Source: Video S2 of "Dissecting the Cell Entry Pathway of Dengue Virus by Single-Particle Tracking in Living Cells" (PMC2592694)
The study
The authors follow single fluorescently labelled dengue virus particles (serotype 2, strain PR159 S1) in living BS-C-1 cells (African green monkey kidney) that express fluorescent markers of the endocytic pathway.

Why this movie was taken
It is an example of one particle tracked in a cell co-expressing Rab5-eCFP (blue, mainly marks early endosomes) and Rab7-eYFP (green, mainly marks late endosomes); endosomes with both are called intermediate. The virus is red (DiD in its membrane, largely self-quenched; it brightens if the dye is diluted by membrane fusion). The white circle marks the tracked particle; letters and arrows added by the authors mark moments of interest. Single merged panel. DiD was recorded at 2 Hz; the Rab channels update only every 4 frames, so they may seem to lag behind the virus. Playback is 10x real time. No clock or scale bar is visible in the frames supplied.

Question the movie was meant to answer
How does the particle move, which marked compartments, if any, does it associate with over time, and do its signal or theirs change?

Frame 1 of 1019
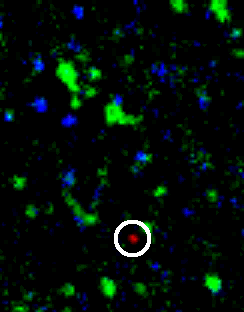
A single dengue virus particle is at the start of its route into a kidney epithelial cell, and so far it lies in neither marked endosome type: its compact, modest DiD spot sits in a patch with no clear Rab5 or Rab7, the nearest Rab7 body being roughly a micrometre or less away, by my guess. It could be on the plasma membrane, in a clathrin-coated pit or in an unmarked vesicle; one frame cannot tell these apart. The modest DiD signal fits dye still self-quenched in an unfused viral envelope.

Around it, the endosomal system is already sorted into identities. Rab5 marks small, scattered early endosomes, while Rab7 marks rounded late endosomes and larger, elongated or clustered ones. A few bodies carry both GTPases, as intermediate endosomes would, although some Rab5 spots merely abut Rab7 bodies and may be docked neighbours.

From other work, clathrin-coated vesicles deliver cargo to Rab5 endosomes, which mature by exchanging Rab5 for Rab7 as they acidify and travel along microtubules. Low pH rearranges the dengue E protein, which drives fusion and genome release. The experiment asks which of these compartments receives the virus, and whether DiD dequenching reports fusion there.

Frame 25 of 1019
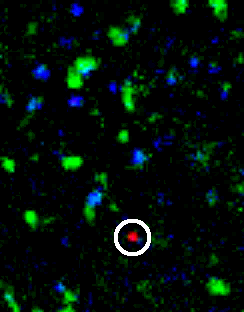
The virus has not yet joined an endosome. Over about 12 s (at 2 Hz) it barely moves while the endosomes around it travel, so it is probably still tethered at the cell surface, in a coated pit or in an unmarked vesicle not yet engaged by motors. One Rab7 body moves past it, stays separate, and ends up abutting a Rab5-bright body. This mobility suggests the transport machinery is running close by but has not captured the virus.

Faint Rab7, then a small Rab5 speck, appear beside the particle in the last few seconds. Neither persists or moves with it, so they are more likely passing vesicles or noise than recruitment. DiD looks slightly stronger than at the start, but a small rise like this could be focus, and it falls far short of the dequenching expected from fusion.

Elsewhere, large Rab7 clusters split and reshape within seconds, as mobile late endosomes would, while several Rab5 endosomes only jiggle locally.

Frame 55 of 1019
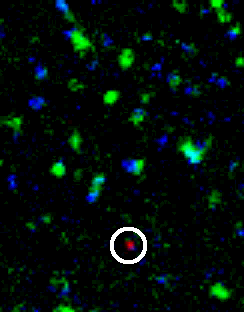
The virus is still almost stationary and outside any clear endosome; over these 15 s it only creeps a fraction of the distances covered by nearby Rab7 bodies. That still fits a particle held at the plasma membrane, in a coated pit or in an unmarked vesicle. DiD dims and partly recovers, so the slight rise I noted earlier was probably fluctuation in focus or signal, with no sign of fusion. Faint Rab5 flickers at the particle's edge again near the end, but is too weak to call Rab5 recruitment.

The surrounding endosomes are interacting. One Rab7 body touches a Rab5 endosome, then a gap opens within seconds, suggesting brief contact rather than full merger. Farther away, an elongated Rab7 body, apparently newly arrived, meets a weak Rab5/Rab7 patch, and their signals stay overlapped. This could be docking or fusion producing an intermediate endosome; the merged signal cannot separate them.

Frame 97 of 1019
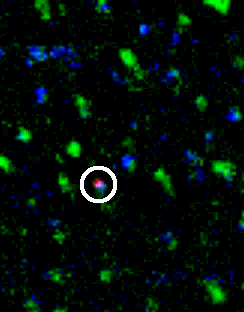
The virus has started moving and reached an endosome already carrying both Rab5 and Rab7, an intermediate endosome. It jumps toward this body within the first 2 s, pauses for about 10 s, then covers the remaining gap in 2 to 3 s, the step marked A. The endosome hardly moves and carried both GTPases before contact, so the virus came to an existing compartment rather than building one around itself.

This stop-and-go travel suggests that the virus is now in a vesicle moved by microtubule motors, though the switch from tethered to mobile does not show when it was internalised. During the last 4 s or so of the pause faint Rab5 overlaps the particle, and a patch is left behind as it departs, as lagging Rab images of a shared move would show. Its vesicle may therefore already have carried a little Rab5, but the signal is barely above background.

DiD is drawn into a streak along the path during the final run, so the carrier moved fast within one exposure. It nearly vanishes at arrival, from motion or focus, then returns at the endosome's edge and partly overlaps Rab5 and weaker Rab7. The pair stays together for at least 7 s, but docking cannot yet be told from delivery into the lumen. DiD shows no sustained surge, so there is no sign of viral fusion.

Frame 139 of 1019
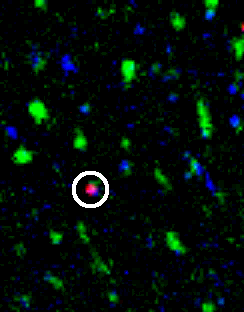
The virus stays with the intermediate endosome for the whole 21 s, and the two now wander together in small back-and-forth steps. Rab5 signal remains at the particle as it drifts, with weaker, variable Rab7, so this is a lasting association rather than a passing contact. Shared movement makes delivery into the endosome, or firm docking to it, more likely than before, although at this resolution a virus in the lumen looks much like one in a tethered vesicle.

The Rab signals overlap the virus fully at some moments and sit to different sides at others. Lagging Rab images could produce such offsets, as could distinct Rab5 and Rab7 membrane domains or the virus shifting within the endosome. Neither Rab shows a steady trend, so maturation towards a Rab5-free late endosome is not evident. DiD is somewhat stronger than on arrival but fluctuates without a sudden jump, so viral fusion is still not indicated.

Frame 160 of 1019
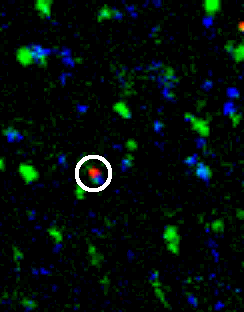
The virus remains with its endosome, which is now marked mainly by Rab5, and the pair becomes more mobile: after small reversing steps, it makes a larger displacement in the last 1.5 s or so. Rab5 stays at or beside the particle throughout, though weaker than before. Rab7 falls close to background for most of these 10 s, overlapping the virus only briefly about 7 s in. The Rab7 seen on arrival at A has therefore thinned, which is the opposite of maturation; loss of Rab7-bearing membrane or a change of focus could explain it. After the final step Rab5 sits behind the virus, as the slower Rab imaging would produce, so the offset need not mean separation. The stop-and-go reversals probably reflect opposing microtubule motors, which this movie does not label.

A separate Rab7 late endosome approaches, brushes past a Rab5 body, then passes the virus in the opposite direction without visible merger. Proximity alone is evidently not enough for fusion here; other work shows that late endosomes need tethers and SNAREs to fuse. DiD does not surge, so viral membrane fusion remains unsupported.

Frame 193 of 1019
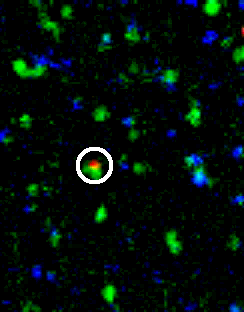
The endosome holding the virus shifts from mainly Rab5 to mainly Rab7, though the change is not yet secure. Rab5 sits clearly beside the particle at first, thins within about 5 s, returns only as faint patches, and is essentially absent by the end. Rab7, near background before, appears beside the virus in the first second or two and stays against one side of it, varying in strength. In the last 2 s it broadens and partly overlaps the particle.

Opposite trends in the two GTPases would fit maturation, in which, from other work, Rab7 activation accompanies Rab5 inactivation and release. Rab7 also rises just as the passing late endosome slides by, so some could have come from a brief contact, although that body leaves intact and no exchange is visible. The final broadening might be another late endosome docking or fusing: one lying a short distance away is no longer in its place, but its path cannot be followed. A focus change is also possible, so the pattern must persist.

The virus makes only small reversing steps, so its earlier larger move did not become sustained transport. DiD stays compact without a surge, so viral fusion is still not evident.

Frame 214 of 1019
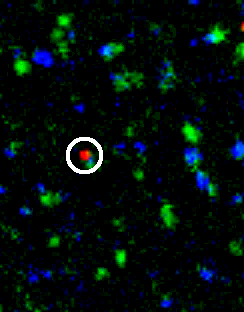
The virus's endosome still has an intermediate identity. Rab7 persists against the particle for most of these 10.5 s, but Rab5 is back within about 2 s, overlaps the virus, then lies beside it through to the end. My earlier reading of Rab5 loss was therefore premature: that dip was probably focus or flicker, or membrane domains turning. Rab7 also shrinks and weakens by the end, so a completed merger with a late endosome is not supported.

The particle barely moves for about 7 s, then makes a quick step within 2 s and pauses again. Both Rabs trail it and then appear closer, as delayed imaging of a shared move would give. This fits a brief motor-driven run of the whole endosome.

DiD looks somewhat stronger after the step but stays compact; less overlap with Rab7 could contribute, so this is not yet dequenching by fusion. Nearby, a Rab7 body and a Rab5 endosome touch and separate within seconds, another transient contact.

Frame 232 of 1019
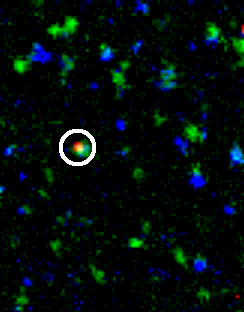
The virus now looks more firmly part of its intermediate endosome, which makes a short run and then turns back. The particle moves one way for about 3 s, with Rab5 and Rab7 trailing. It reverses within about 1.5 s, and Rab7 then lies toward the position just left, while Rab5 overlaps the virus. During the pause that follows, both Rabs largely coincide with DiD. An offset that flips with direction and shrinks at rest is what the delayed Rab imaging of one shared carrier predicts. This favours virus inside the endosome, though tight docking is still possible. The reversal probably reflects opposing motors, such as dynein and kinesin, on one endosome.

Rab7 is clearer than at the start of this interval, so its earlier weakening was probably flicker. Rab5 also remains, so conversion to a late endosome is not shown. The stronger DiD after the last step did not build into a surge, so viral fusion is still unsupported.

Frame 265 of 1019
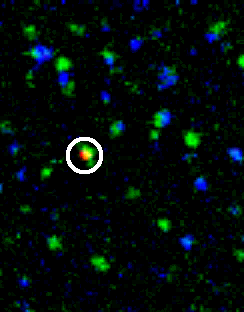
The virus's endosome is again leaning toward a late identity, with Rab7 gaining on Rab5. The particle first steps away and turns back within about 5 s, leaving both Rabs briefly behind. Rab5 then overlaps it while Rab7 lags, and after about 11 s all three signals coincide during a pause. Their reunion again supports one shared carrier. In the last 5 s Rab5 fades from the particle while Rab7 stays and broadens. Rab7 lies to one side, not straight behind the last small step, so lag alone does not explain the offset; the virus may sit off-centre in the endosome.

This is what Rab5-to-Rab7 conversion would look like, but Rab5 has dipped and returned before, so its absence must last.

A mixed Rab5/Rab7 endosome travels toward the virus and halts short of it, so no merger explains the Rab7 gain. Farther off, a Rab7 body comes to abut a Rab5 endosome. DiD stays compact without a surge, so viral fusion remains unsupported.

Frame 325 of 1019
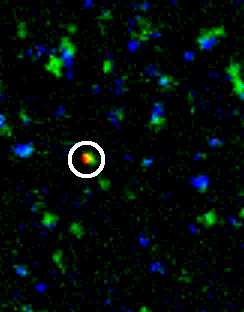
The virus's endosome keeps Rab7 throughout these 30 s while Rab5 returns and then falls away, so it is closer to a late identity but has probably not fully converted. Rab5 reappears within 5 s and still overlaps the particle at 10 s, so the loss I noted last time was again premature. It then weakens to traces, apart from one clear return about 23 s in that lasts no more than 2 s. Gradual Rab5 release fits maturation, and that flash could be a passing early endosome, focus or residual Rab5 turning into view; earlier dips reversed, so this one must outlast them.

The carrier barely moves, yet Rab7 often lies to the same side of the virus. A persistent offset at rest cannot be imaging lag; the virus may sit off-centre in the endosome, or the channels may be slightly misaligned.

The mixed endosome that had halted nearby is gone within about 10 s, with no visible merger. Farther away, a Rab7 body stays against Rab5 endosomes for many seconds with their signals largely separate, suggesting docking more than fusion. DiD stays compact without a surge, so viral fusion is still not indicated.

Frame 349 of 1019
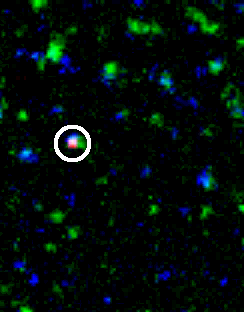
The virus's largely Rab7-marked endosome meets a separate Rab5-bearing vesicle and probably begins to merge with it, the moment marked B. Over the first 4 s or so Rab7 covers the particle with little Rab5, while a small Rab5 body appears nearby and reaches its edge. The carrier then steps toward that body within 2 s, so both seem to close the gap. Rab5 lies against the virus for several seconds, then strongly overlaps it by the end, with Rab7 to the other side.

This time Rab5 seems to come from outside, so its return is better explained by contact with an early endosome than by recruitment from the cytosol. From other work, Rab5 effectors tether such endosomes before SNAREs fuse them. Rab5 also shows briefly with Rab7 on the side the virus has just left, so the carrier may have kept some of its own.

Overlap cannot yet separate fusion from tight docking; sustained shared movement would favour fusion. DiD shows no clear surge, so viral membrane fusion remains unsupported.

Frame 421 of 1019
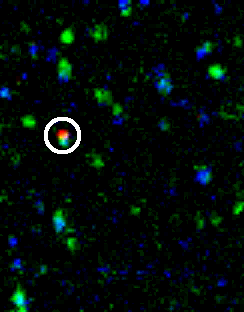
The meeting at B has lasted: the virus's carrier has probably fused with the Rab5-bearing vesicle and is again a true intermediate endosome. Rab5 stays on or against the particle through all 36 s, including a short step about 12 s in, while Rab7 at first keeps mainly to one side. From about 16 s in both Rabs overlap the virus for much of the time; Rab5 weakens for a second or two around 24 s, then strongly coincides with Rab7 and DiD about 3 s later. By the end both Rabs are weaker and coincide in one small patch against the particle. Signals that began on different sides now overlap and have moved with the virus, which favours merged membranes over passing contact, although a tightly docked pair could look similar.

The final patch is not straight behind the latest small step, so lag alone does not explain its offset; the virus may lie off-centre. Rab5 declines over the last 8 s or so, but it is still present, so Rab5-to-Rab7 conversion remains incomplete.

A neighbouring Rab7 late endosome wanders close by but stays separate. DiD remains compact with no sustained rise, so viral fusion is still not indicated.

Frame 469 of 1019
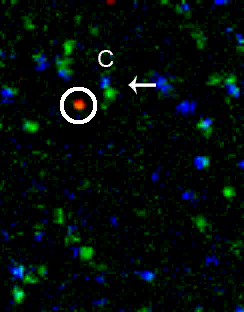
The virus's carrier becomes mostly Rab7-marked again, then runs toward a neighbouring mixed Rab5/Rab7 endosome, the one followed by arrow C. The particle makes small reversing steps for the first 12 s or so, drifts that way, and covers most of the distance in the last 4 s. This is probably another burst of motor-driven transport. The neighbour moves little, and a clear gap remains, so this is an approach with no contact yet.

Both Rabs stay with the particle through most of the wandering, which keeps the proposed fusion at B plausible. Rab5 overlaps it at about 16 s, then falls to at most a trace while Rab7 overlaps and weakens after the final step. Lag and earlier reversals mean this is not yet secure conversion.

The neighbour's Rab5 and Rab7 lie side by side, as membrane domains or docked vesicles could. DiD remains compact without a surge, so viral fusion is still not indicated.

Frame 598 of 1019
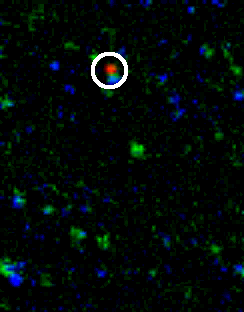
The virus's carrier has reached the mixed endosome at C and has probably fused with part of it, becoming intermediate again. Within about 8 s the particle jumps onto the neighbour's position and then slightly past it. Rab5, reduced to a trace before, now lies against the virus together with Rab7, and overlaps it most clearly about 58 to 62 s in. Both stay with it for the rest of these 65 s as it drifts back toward the neighbour's position, then away again. Such lasting shared movement favours Rab5 gained through membrane merger over a passing touch, though docking remains possible.

The merger looks incomplete. A Rab7-bearing body stays near the neighbour's original position, separated by a gap, and shows Rab5 at its edge. About 41 to 45 s in, the drifting carrier touches it and Rab7 signal bridges the two, but the gap reopens within 2 s and the body then retreats over about 6 s before its signal is lost. This second contact therefore ended in separation, and the neighbour was probably two docked vesicles, or it divided.

Repeated Rab5 gain after encounters argues against simple one-way conversion here. DiD fluctuates but stays compact, with no sustained surge, so viral fusion is still unsupported.

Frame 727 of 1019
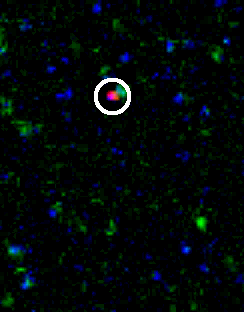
The virus's carrier shifts toward a late identity for about 43 s, then shows Rab5 again. Rab5 lies strongly against the particle at first and thins as Rab7 spreads from one side. By about 43 s Rab7 covers the virus with little detectable Rab5, while the pair makes only small steps. This fits Rab5 release during maturation, but a little Rab5 is back beside the virus about 10 s later.

In the last 11 s the carrier makes a larger step. A patch with both Rabs sits roughly behind the virus, as imaging lag predicts, but a second Rab5 signal overlaps the virus on its far side. This could be contact with another early endosome or a separate Rab5 domain; it must persist to suggest fusion.

Rab7 centred on the virus for at least 10 s makes fixed channel misalignment a poor explanation for the earlier offsets. A separate Rab7 late endosome jiggles, then travels away. DiD stays compact without a sustained surge, so viral fusion is still unsupported.

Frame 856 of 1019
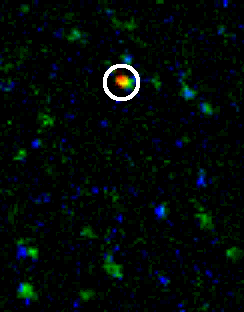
The virus's carrier now looks like a late endosome, the state the authors mark as D about 16 s in: Rab7 stays on or against the particle through these 65 s, while Rab5 is reduced mostly to edge traces. The far-side Rab5 signal I noted last time is largely gone within 7 s, so it was probably a passing contact or a short-lived domain, not lasting fusion. Rab7 strongly covers the virus at that point and follows it through a larger step over the next 20 s, a partial return and small moves afterwards. At D the virus lies under Rab7 with no Rab5 above background. Rab5 overlaps it weakly for about 4 s some 50 s in, then fades again. Rab7 retention with so little Rab5 for nearly a minute is the best case yet for conversion, although a trace of Rab5 remains at the end.

Rab7 repeatedly extends to the same side of the virus even when movement is small, which again suggests an off-centre particle. A separate Rab5-bearing body lies close by late on without visible merger.

DiD looks somewhat broader and stronger by the end, but the change is modest and shows no abrupt jump. A Rab7-rich, presumably acidic compartment could trigger viral fusion, but this is not yet evidence that it has happened.

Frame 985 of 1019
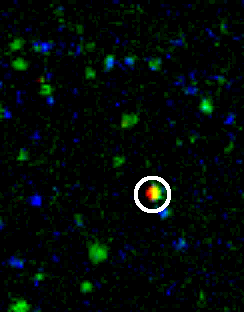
The virus's compartment now behaves as a Rab7-marked late endosome and makes its longest run so far. The particle creeps for about 32 s, then covers several times that distance within the next 10.5 s before slowing. Rab7 covers it before the run, trails it during the run as lagging images would, and covers it again afterwards, so virus and endosome clearly travelled together, making lumenal delivery more likely than loose docking. Rab7 is stronger here than at any earlier stage. A long run after so much reversing suggests microtubule motors pulling in one direction. In other work Rab7 recruits dynein, but the direction relative to the nucleus is not shown here.

Rab5 is mostly down to edge traces, strengthening the case for conversion. It overlaps the virus clearly only about 12 s in, for no more than 2 s, while a Rab5-bearing body sits just outside, so a passing touch is the likeliest source. A clearer Rab5 signal appears beside the virus after the run, probably from a small Rab5/Rab7 body already waiting there. The carrier reaches it, then steps back, leaving it roughly in place, so this looks like contact without fusion.

Near the carrier, another Rab7 body carries a faint DiD spot that returns through the interval, perhaps a second virus. DiD on the tracked virus is somewhat brighter by the end, but shows no clear jump, so viral fusion remains possible but unproven.

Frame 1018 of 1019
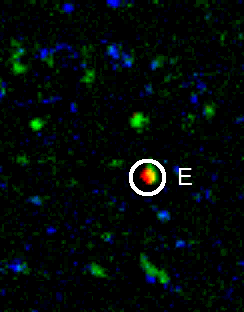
The virus ends the movie in, or at least firmly with, a Rab7-marked late endosome, and its envelope may be starting to fuse there. After a pause of about 3 s, the carrier creeps slowly away from the small Rab5-bearing body it touched, and the gap widens while that body stays put, which confirms contact without merger. Rab5 at the virus shrinks to traces and is undetectable in the last few seconds. Rab7 still overlaps it, completing the most convincing conversion here.

Rab7 now sits on different sides of the virus in turn despite little movement, so the particle probably shifts within the endosome or the endosome turns.

DiD becomes broader and stronger over the last 5 s or so, as letter E appears: the displayed signal is about a quarter above that of the preceding 12 s. This could be dequenching as the viral dye spreads into the endosomal membrane, and E may mark fusion. The spot's centre is saturated on display, so the true rise is probably larger, but the movie ends before it can be shown to last. A late endosome is a plausible site: in other work dengue fusion needs low pH and anionic lipids such as the late-endosomal lipid BMP (PMC2951369). Even real dequenching would report lipid mixing, not genome release.

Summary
Rab5 marks early endosomes and Rab7 late ones. From other work, endosomes mature by exchanging Rab5 for Rab7 while moving along microtubules and acidifying. Low pH triggers dengue fusion, which also needs anionic lipids found in late endosomes (PMC2951369).

For about 28 s the virus barely moves, with no lasting Rab signal. It then jumps, pauses for about 10 s, and by about 42 s (A) has run to an existing endosome carrying both Rabs. The pair wanders in short, reversing steps. Rab5 dominates until about 80 s, while Rab7 thins almost to background; then Rab7 rises and Rab5 only comes and goes.

From about 165 s (B) the carrier meets a separate Rab5-bearing vesicle and both Rabs stay with the virus to about 210 s. It reaches a mixed endosome (C) at about 242 s, and by 299 s both Rabs still accompany it. Fusion is probable at both meetings, but docking remains possible. Rab7 then takes over, with Rab5 undetectable at D (about 380 s) and back only briefly later. The longest run is at about 460–472 s. From about 505 s (E) the virus lies with a Rab7 endosome with no detectable Rab5 and stronger DiD.

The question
The movie answers partly. It clearly shows stop-and-go movement, from unmarked (frame 1) to intermediate (frame 97) to Rab7-marked late endosome (frames 856–1018). Shared movement, especially the run before frame 985, makes delivery into the lumen likely. The Rab signals do change, but not in one step: Rab5 is on the particle in every image from frames 85–160 and 349–421, Rab7 dominates at frame 265, both lie beside the virus at frame 598, and Rab5 is there in only about one image in eight afterwards. Slow Rab imaging and focus limit exact timing. Viral fusion is suggested but unproven: displayed DiD rises by about a quarter in the last 5 s, a minimum because the spot is saturated, and the movie ends. Internalisation is not shown, and one particle cannot establish the usual route.

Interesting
1. The carrier appears to regain Rab5 after meetings at B and C. Endosome identity may reset through fusion instead of maturing one way. Moderately sure; docking or focus could mimic this. Test with faster 3D imaging, a content-mixing assay and acute inhibition of Rab5-dependent tethering.

2. Rab7 often lies to one side of the virus even when the carrier is nearly still, then changes sides near the end. The virus may sit off-centre, or Rab7 may occupy a membrane domain that turns. Low to moderate confidence, given lag and possible misalignment. Test with simultaneous super-resolution imaging and multicolour beads.

3. A separate Rab7 body carries a faint DiD spot that recurs from about 438 s to the end, first close to the virus's carrier and then moving apart from it. It could hold another virus, or dye passed on from the carrier's membrane. Moderately sure that the DiD is real, because it recurs with the body while brighter Rab7 bodies lack it; low confidence in its source. Test by co-labelling the viral capsid or genome, with and without a blocker of endosomal acidification.

